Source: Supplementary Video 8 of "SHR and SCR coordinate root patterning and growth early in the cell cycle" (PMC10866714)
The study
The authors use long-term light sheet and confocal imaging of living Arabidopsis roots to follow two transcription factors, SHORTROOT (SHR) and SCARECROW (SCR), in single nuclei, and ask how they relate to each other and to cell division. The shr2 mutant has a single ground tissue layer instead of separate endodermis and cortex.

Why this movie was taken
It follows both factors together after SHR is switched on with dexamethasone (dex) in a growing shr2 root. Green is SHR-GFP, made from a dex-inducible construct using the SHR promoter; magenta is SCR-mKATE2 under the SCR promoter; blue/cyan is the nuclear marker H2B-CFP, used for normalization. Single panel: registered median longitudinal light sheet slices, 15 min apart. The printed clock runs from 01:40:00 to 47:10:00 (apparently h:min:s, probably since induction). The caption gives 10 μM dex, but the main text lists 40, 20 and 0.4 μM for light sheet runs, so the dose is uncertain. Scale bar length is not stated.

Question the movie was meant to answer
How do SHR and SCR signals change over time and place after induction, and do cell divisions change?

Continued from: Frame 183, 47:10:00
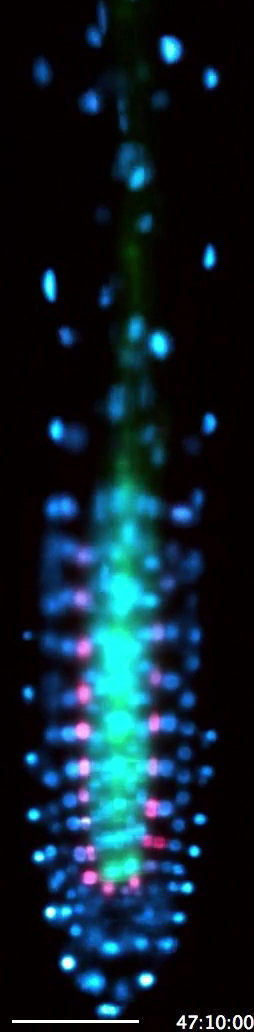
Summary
SHR made in the stele is known to move into ground tissue, where it works with SCR to promote the lengthwise division separating endodermis from cortex. At 01:40 this shr2 root shows only H2B-CFP, and visible divisions are file-lengthening. SHR-GFP rises in the young stele from about 05:00, is clear by 06:25, then extends shootward and levels off low in the stele after about 28 hours. SCR-mKATE2 is distinct next to the stem cell niche by about 12:00 and at the probable quiescent centre by 14:10, and spreads unevenly up both flanks by about 21:00. The first lengthwise division comes at 19:10 to 19:40 in the first flanking cell to make SCR. Others follow at 20:40, 22:25, 22:40, 23:25 (two cells) and 26:10 to 26:40 (three cells), then near the niche at 32:25 and 44:10. Inner daughters keep SCR while outer ones lose it over hours, suggesting endodermis-like and cortex-like fates. Ground tissue cells also divide transversely: an initial-like cell at 27:55, then an outer daughter at 33:40 and its inner sister at 38:10. Elongation continues throughout, so the root repatterns while growing.

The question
The movie answers it partly. The order is clear: no evident SHR or SCR (01:40), SHR in the stele (08:25), SCR in flanking cells (15:40), lengthwise divisions (from 19:10), then two layers with SCR mainly in the inner one (33:25, 47:10). Division orientation changes, because lengthwise ground tissue divisions are seen only after SCR rises, but it is not an all-or-none switch: SCR-positive ground tissue also makes transverse divisions. Nor does SCR level alone set the order, since dim cells divide before brighter neighbours. Overall division rate cannot be judged. Tilts of the section, notably at 23:55 and from 34:25 to 39:00, hide when shootward pairs formed and interrupt some tracks. SHR-GFP is never distinct in responding nuclei in this merged view, although the study's movie showing SHR alone has faint SHR in ground tissue nuclei within hours of induction. The SHR level needed for division therefore cannot be read here, and without an uninduced control, causation rests on prior genetics.

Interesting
Two sisters born at 15:40 differ in SCR, yet both divide lengthwise within 15 minutes of each other, nearly 11 hours later, while another cell appears to hold high SCR for at least five hours before dividing at 44:10. SHR and SCR may set orientation while the cell cycle sets the moment. The timing is clear, the cause a guess from few cells. Tracking single nuclei in 3D with a cell cycle reporter would test it.

Both daughters inherit SCR and the outer one loses it. In the pair born at 26:40 they are equal at first, differ about eight hours later, and by 47:10 the outer has about a quarter of the inner's SCR relative to H2B-CFP. Fate may be set after division by access to SHR. Confidence is fairly high for the loss, lower for its cause. Blocking SHR movement just after division, or measuring SCR decay in both daughters, would test this.

An initial-like cell divides transversely at 27:55, and its upper daughter most likely divides lengthwise at 44:10, the wild-type order. The restored root may thus rebuild a working initial, not only split existing cells. This is one lineage, followed through a tilt. Following several initials for longer in full 3D would test it.

